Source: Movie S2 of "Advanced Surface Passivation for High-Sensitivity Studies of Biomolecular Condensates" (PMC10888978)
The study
The authors develop a coating for microscope glass, made by self-assembly of the surfactant Pluronic F127 (PF127) on hydrophobic glass, for imaging biomolecular condensates (phase-separated protein droplets) reconstituted from purified proteins. There are no cells.

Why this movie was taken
It tests adding defined anchor points to the coating. Glass is treated with biotin-labelled BSA before PF127, then NeutrAvidin (15 nM), which can link it to condensates containing 1% biotin-labelled polySUMO. Five panels side by side show polySUMO/polySIM condensates (engineered multivalent proteins) on glass treated, from left to right, with 0, 0.1, 1, 10 and 100 µg/ml biotin-BSA. Red is condensate fluorescence, probably Atto 647N-labelled polySIM (the legend does not name the dye). The related figure was imaged by spinning disk confocal with a 100× objective. The printed clock runs from 0.00 to 30.69 s. Scale bar 10 µm.

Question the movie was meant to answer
How do the condensates behave over time on the surface at each biotin-BSA concentration, and does this differ between panels?

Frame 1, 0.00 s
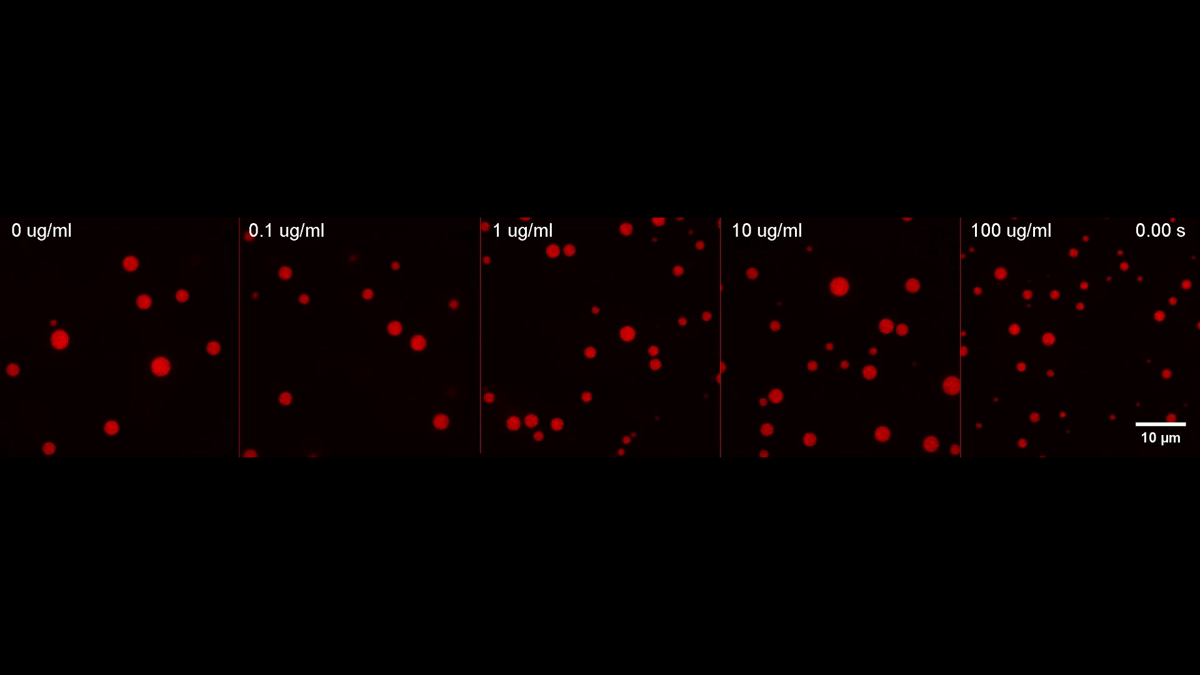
PolySUMO and polySIM are chains of repeated binding modules. Each SUMO–SIM bond is weak and short-lived, but many together crosslink the chains into a dense phase that separates from dilute solution, with no cell or membrane involved. The labelled protein, probably polySIM, is concentrated inside compact bodies about 1–4 µm across, against a nearly dark surrounding solution. Their round outlines and even interiors fit liquid droplets shaped by surface tension, although one optical plane cannot show how far they flatten onto the glass.

PF127 should present a hydrated polymer brush that gives proteins little to hold, so on the bare coating droplets should settle under gravity yet stay free to diffuse. Biotin-BSA adds anchors: NeutrAvidin can bridge it to the 1% biotinylated polySUMO. The experiment asks how many such bridges are needed to stop a droplet moving without making it wet the surface.

At time zero droplets are round at every dose, so even dense anchoring has not visibly spread them. The three higher doses hold more droplets, and those at 100 µg/ml are mostly smaller; capture before droplets could meet and fuse might explain this, but so could uneven settling or choice of field. One frame cannot reveal which are tethered; their motion will.

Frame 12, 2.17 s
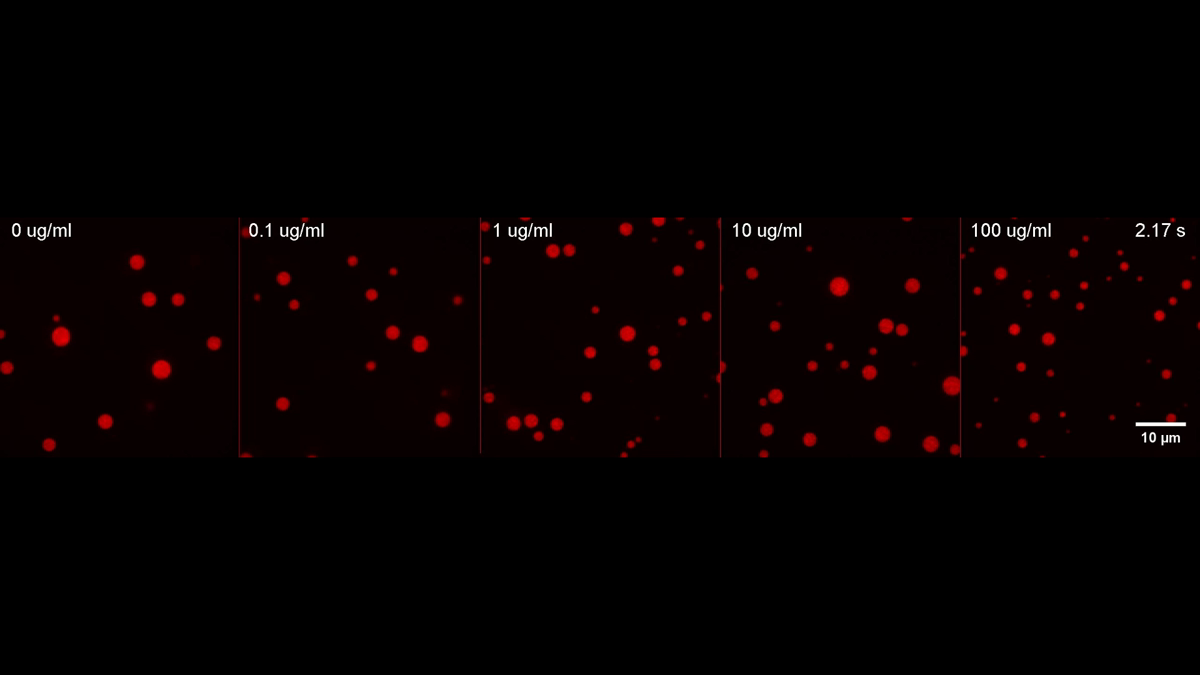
Without enough anchors, the droplets are diffusing. At 0 and 0.1 µg/ml, most wander roughly 0.5–2 µm in about two seconds, neighbours heading different ways, so thermal motion explains this better than flow or stage drift. That distance is near what a micrometre-sized sphere should diffuse in water, even slowed by a nearby wall, suggesting the PF127 brush holds them very weakly.

At 1 µg/ml and above, nearly every droplet keeps its place, probably because several NeutrAvidin bridges hold each one. The tethering threshold thus appears to lie between 0.1 and 1 µg/ml. The exception at 1 µg/ml is a row of three tiny droplets that shifts together by about 1.2 µm without changing its spacing, so they are probably linked. Isolated droplets about 1 µm across in the same panel stay put, so small size alone does not explain its freedom.

At 0.1 µg/ml, dim droplets brighten into view, probably moving vertically into the focal plane rather than newly condensing. On the bare coating, a small droplet nears a large one, then separates without fusing; they may lie at different heights. Captured droplets stay round, with no visible spreading.

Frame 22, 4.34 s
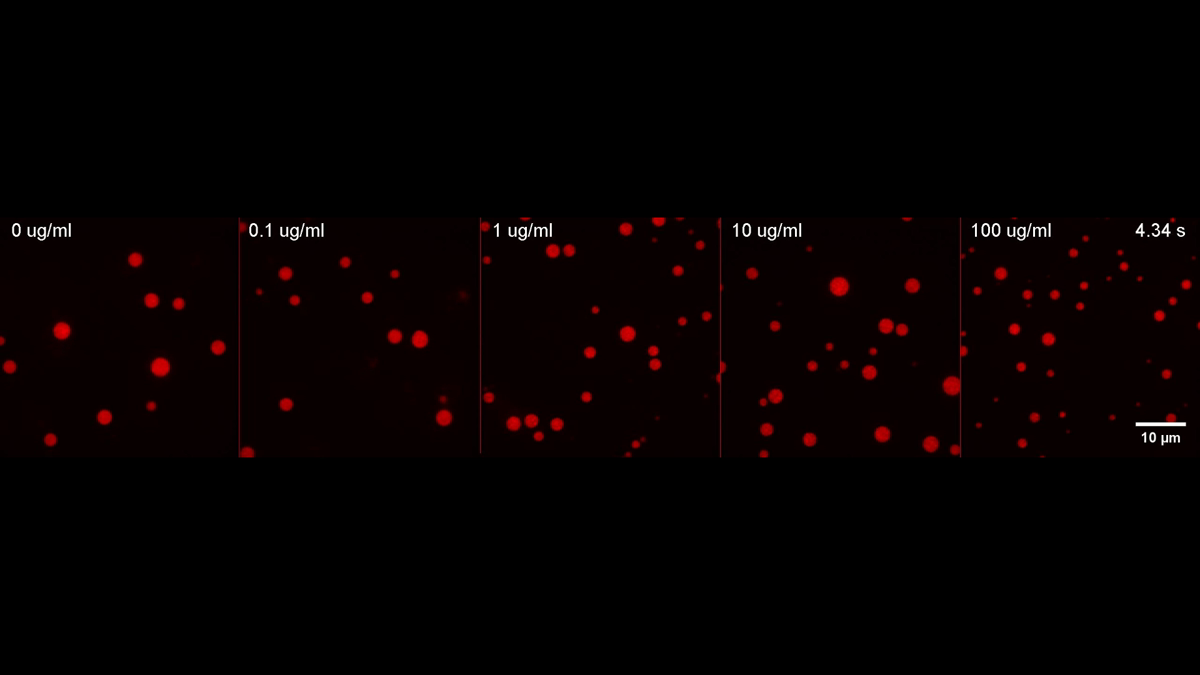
Unanchored droplets are moving vertically as well as sideways, and the smallest move most. On the bare coating, the small droplet that had parted from its large neighbour dims and vanishes within about 0.6 s, while another comes into focus; the large droplets wander sideways but stay bright. At 0.1 µg/ml, two droplets fade away and one near a large droplet brightens. Fading without a visible merger fits drifting out of the focal plane, not fusion or dissolution.

Buoyant weight grows with volume, so gravity probably keeps large droplets near the glass while thermal motion can lift micrometre-sized ones well above it.

At 1 µg/ml and above, almost all droplets hold position, strengthening the case for tethering. The linked row at 1 µg/ml still drifts as a unit, by about 0.9 µm; its smaller members dim near 3.4 s and are back by 4.3 s while the largest stays bright, so the row also tilts or bends out of the focal plane. I see no fusion or spreading.

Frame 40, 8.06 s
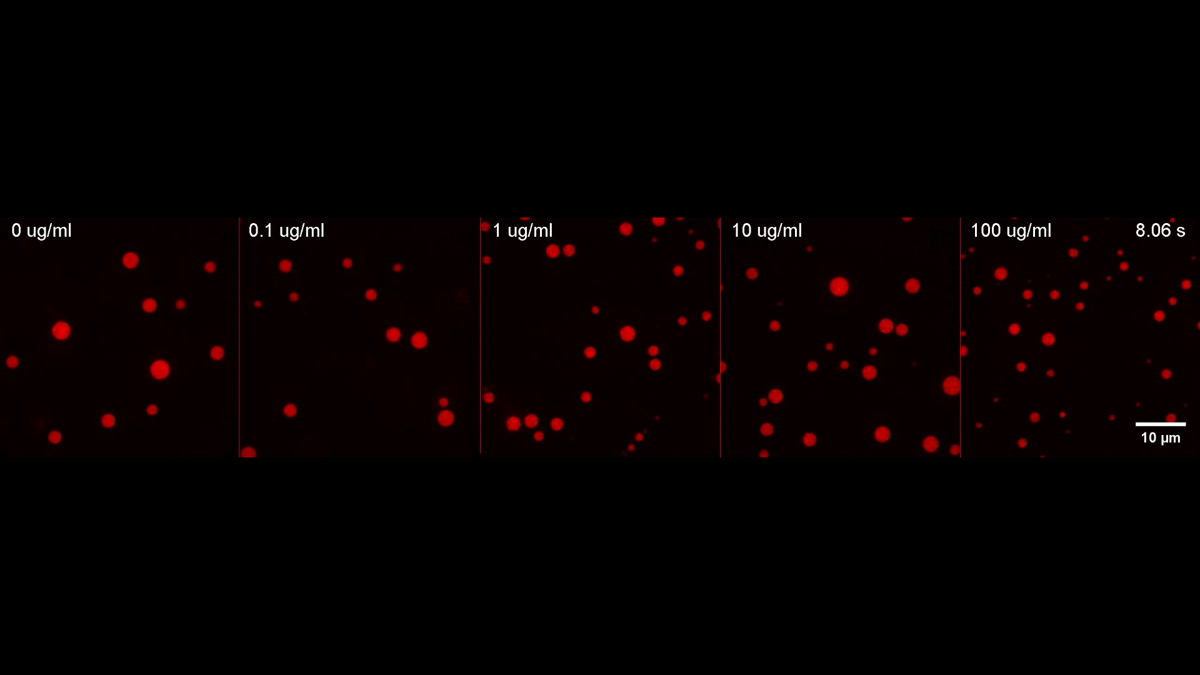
Without anchors, each droplet keeps making its own thermal excursions toward and away from the glass. On the bare coating, one droplet fades in over about two seconds while a neighbour a few micrometres away dims and narrows. Opposite changes in one field argue against microscope refocusing, and the narrowing probably means the optical plane is cutting nearer that droplet's edge, not that it is losing protein. A smaller droplet nearly disappears and then returns at almost the same spot, which fits drifting out of focus and back better than dissolution.

Sideways, droplets on the bare coating end about 1.2 µm or less from where they began, and the largest move 0.5 µm or less. At 0.1 µg/ml, some smaller ones travel 1.4–2.4 µm, as expected if diffusion is faster for small spheres. A small droplet there brightens beside a large one without fusing, so they may still lie at different heights.

At 1 µg/ml and above, almost all droplets stay fixed and round; the linked row at 1 µg/ml swings by about 1.6 µm, still with even spacing, and a fainter member comes into view at its end.

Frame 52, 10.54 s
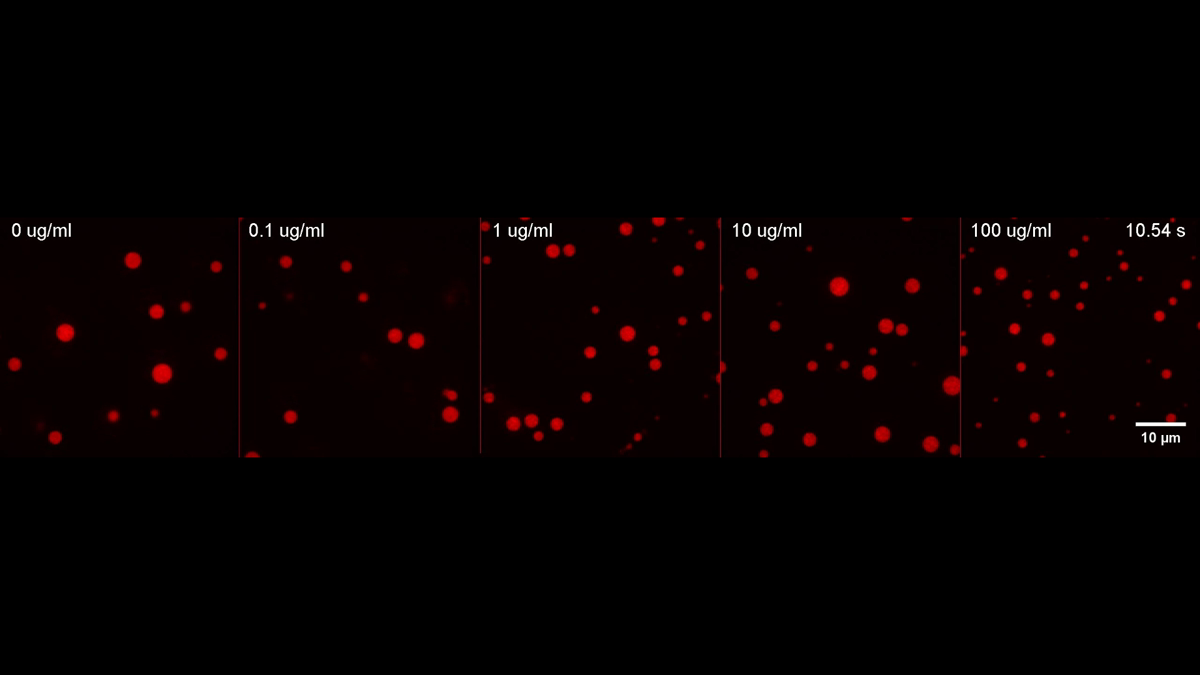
On the bare coating, the droplets now share a slow drift on top of their thermal wandering. All tracked ones shift toward the same side, on average by about 0.8 µm, including the two largest, whereas those at 0.1 µg/ml scatter in different directions. Weak convection probably carries the unanchored droplets. If the panels were recorded separately, stage drift is also possible, since the fixed droplets at higher doses cannot rule it out. Thermal motion alone does not cover this interval.

Vertical motion stays individual: one mid-sized droplet dims and narrows, its smaller neighbour shrinks in section, and another dims, then recovers. At 0.1 µg/ml, two small droplets fade nearly from view, and the small one beside a large neighbour proves to be a pair. From about 9.3 s its outline lengthens into two bodies about 1.3–1.5 µm apart, centre to centre. Either a partner drifted in from another height or a doublet standing on end tipped over. Neither fuses with the large droplet.

At 1 µg/ml and above, almost every droplet holds its place and round outline. In the linked row at 1 µg/ml, the largest droplet ends near where it began while its smaller end member dims, probably out of focus.

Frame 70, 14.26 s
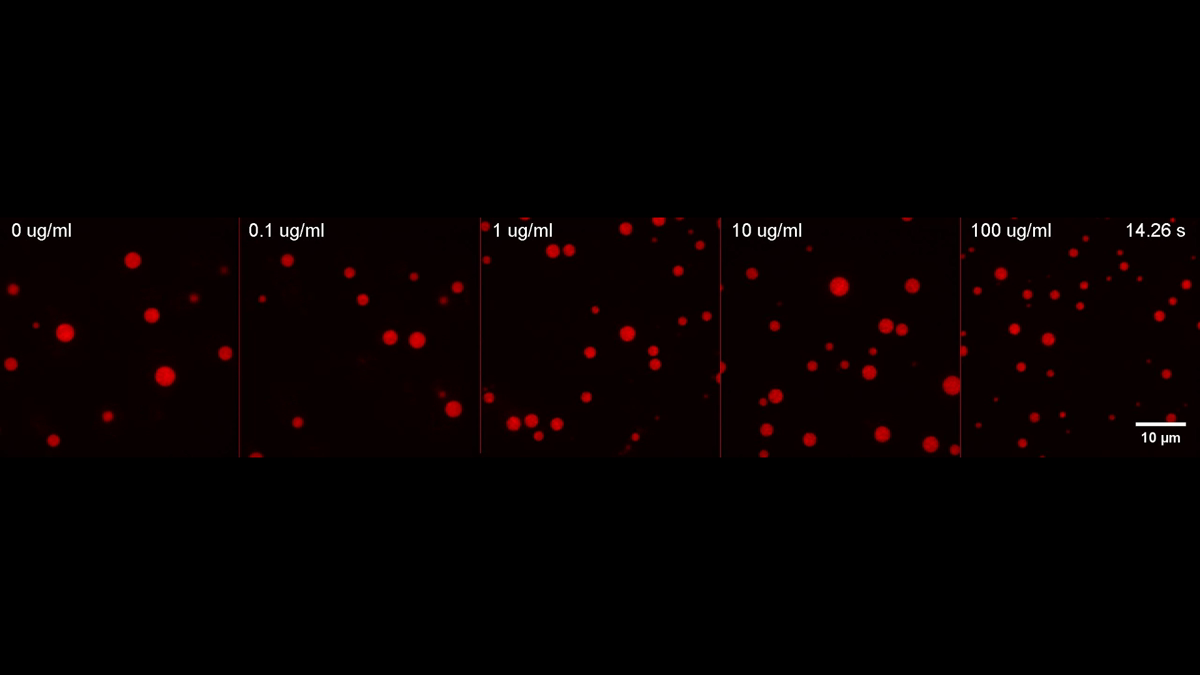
Unanchored droplets keep bobbing above the PF127 brush, and this interval shows most clearly that fading is reversible. On the bare coating, a droplet about 2.5 µm across dims and narrows to a faint spot, then regains its full brightness within about 0.6 s in nearly the same place. Dissolving and re-condensing that fast at one spot is unlikely, so it probably rose or sank through the optical plane. Two smaller neighbours fade and return on their own schedules, while the largest droplets stay bright, probably held low by their weight.

The shared drift on the bare coating did not persist: some droplets end where they began and others move about 1 µm in different directions, so any earlier flow or stage movement was brief.

At 0.1 µg/ml, several droplets come into focus. The small pair turns until one member hides, shows both again near 13.6 s, then dims as a unit while moving away from its large neighbour unfused. At 1 µg/ml and above, almost all stay fixed and round, so these tethers hold for at least 14 s without visible spreading. In the linked row, all but the largest droplet blur away near 11–13 s and then return, as if the row swings about.

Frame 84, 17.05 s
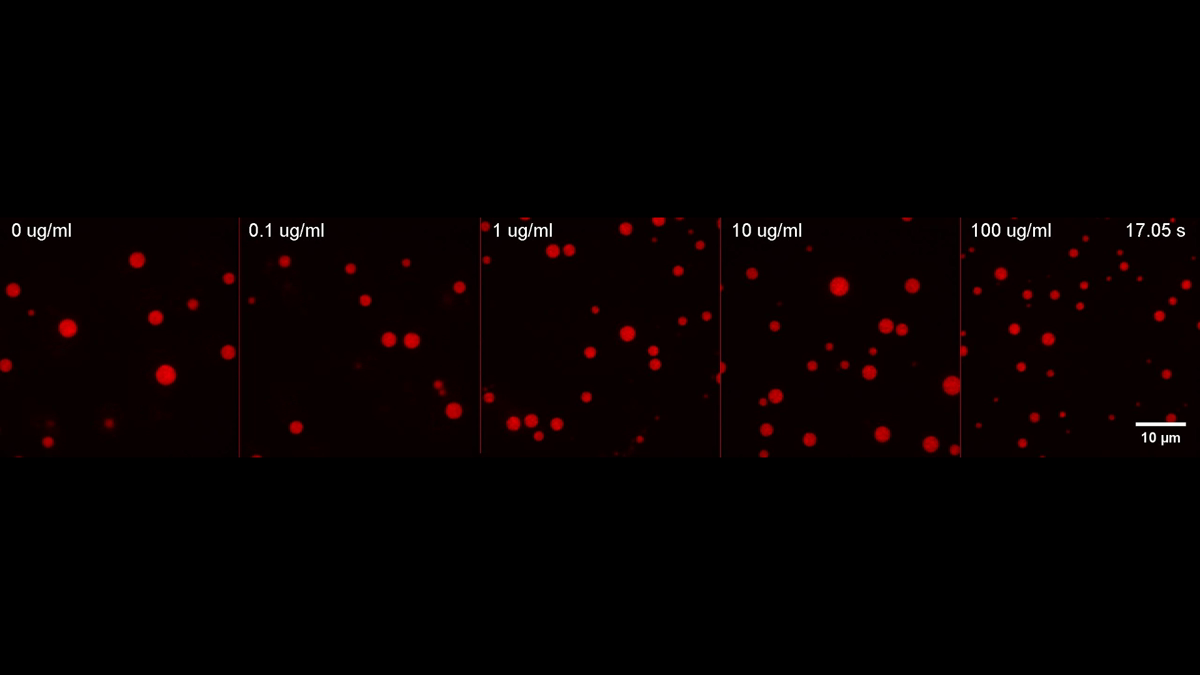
Droplets on the bare coating keep exchanging between heights above the PF127 brush. One about 2 µm across goes from near-invisibility to a sharp, bright disc over roughly two seconds, while a neighbour a few micrometres away flickers down, up and down again, and another dims for most of the interval. Such independent timing again points to individual thermal motion. The largest droplets stay bright; one barely moves while others shift about 1 µm in differing directions, so shared drift has not returned.

At 0.1 µg/ml, two 3 µm droplets narrow their centre-to-centre distance from roughly 5.5 to 4.5 µm but do not touch. Diffusion alone could do this; nothing shows attraction. The small pair drops out of focus as one blurred body for about two seconds and comes back still paired, about 1.7 µm between centres. Leaving and returning together suggests its members are stuck to each other, not merely passing.

At 1 µg/ml and above, almost all droplets remain fixed and round. The linked row at 1 µg/ml bends as it moves, and dim droplets appear along a curved line between and beyond its brighter members, so it looks like a flexible string of small condensates.

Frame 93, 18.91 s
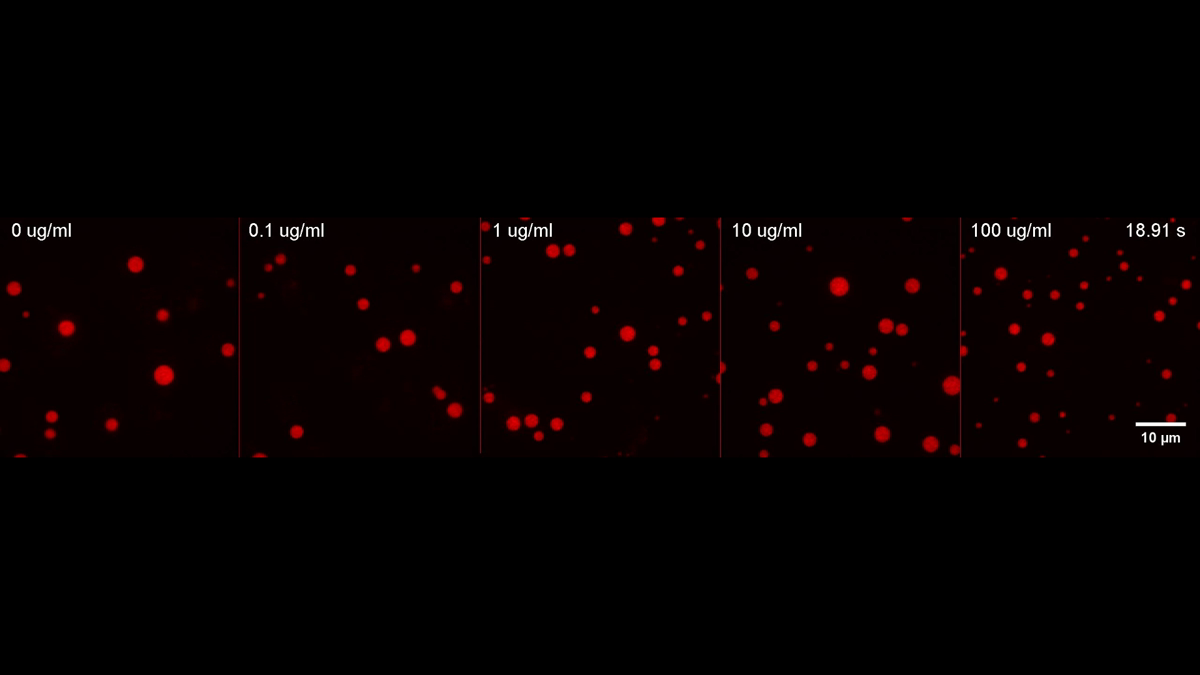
At 0.1 µg/ml, the two 3 µm droplets behave as independent neighbours. Having closed to about 4.5 µm, they turn slightly around each other and separate to roughly 5 µm, as diffusion without attraction would allow. The small pair beside them behaves differently: it turns and shifts as one body, its members staying about 1.4–1.8 µm apart in projection, with no visible rounding into one.

On the bare coating, one droplet goes from near-invisibility to a sharp disc within about a second, while another fades from view and a third dims and partly recovers. The first droplet and its close neighbour both move about 1.4–1.6 µm the same way, keeping their spacing, though the largest droplets barely shift. Hydrodynamic coupling could do this, but so could chance.

At 1 µg/ml and above, captured droplets stay fixed and round. The string at 1 µg/ml tilts: its largest droplet blurs to a faint haze by the end while smaller members at the far end sharpen. At 10 µg/ml, a new faint spot appears beside captured droplets from about 18.3 s, probably a droplet from the solution reaching the anchored surface.

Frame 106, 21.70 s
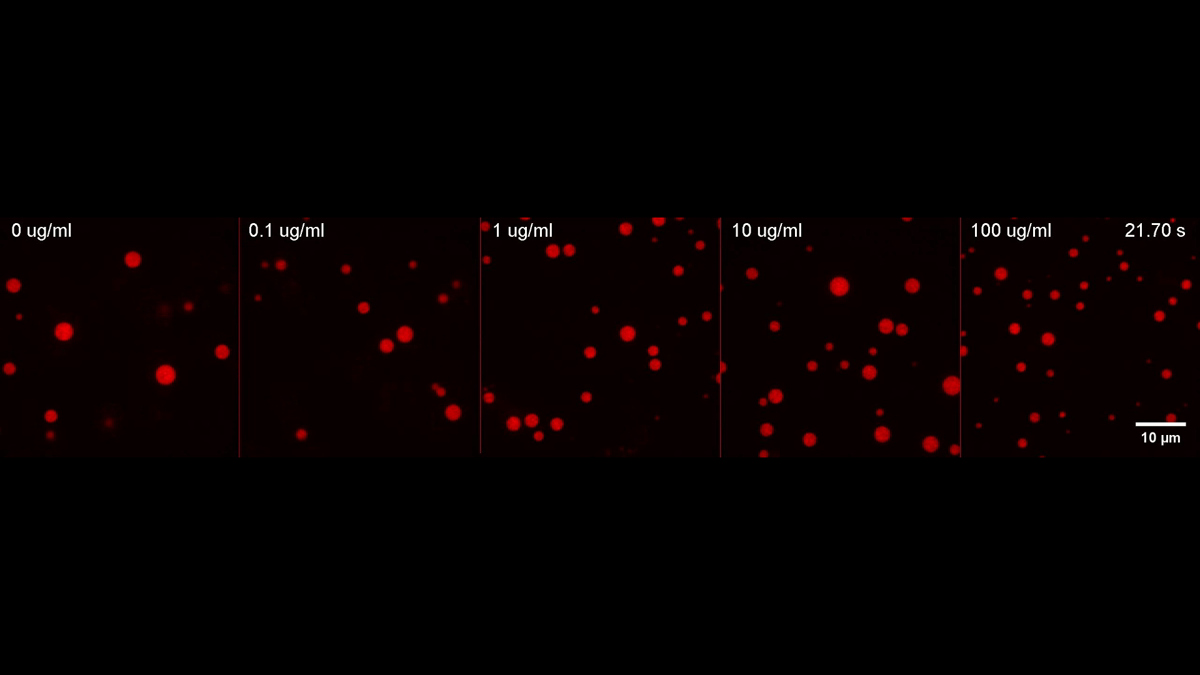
At 10 µg/ml, a free droplet has now reached the anchored surface but is only loosely held. A spot about 1.3 µm across sharpens by 19.2 s and stays bright and in focus, yet jitters about 0.3 µm between exposures. It remains within about 1 µm of its starting place, less than free droplets of similar size roam in that time, so probably one or a few bridges hold it.

On the bare coating, three smaller droplets dim together by about 19.8 s and partly recover within about 0.6 s, so a small focus shift or vertical flow may add to their thermal bobbing. They later diverge: two nearly vanish by the end, and another droplet comes into focus nearby. One large droplet widens from roughly 3.3 to 3.7 µm without a visible merger, probably because the optical plane cuts nearer its equator.

At 0.1 µg/ml, the two 3 µm droplets drift back to about 4.3 µm apart without touching. In the small pair, one member dims near 20 s and returns at the same spacing, as a tumbling doublet would. At 1 µg/ml most of the string stays out of focus. Elsewhere, captured droplets stay fixed, round and steadily bright, so anchoring probably suppresses vertical as well as lateral motion.

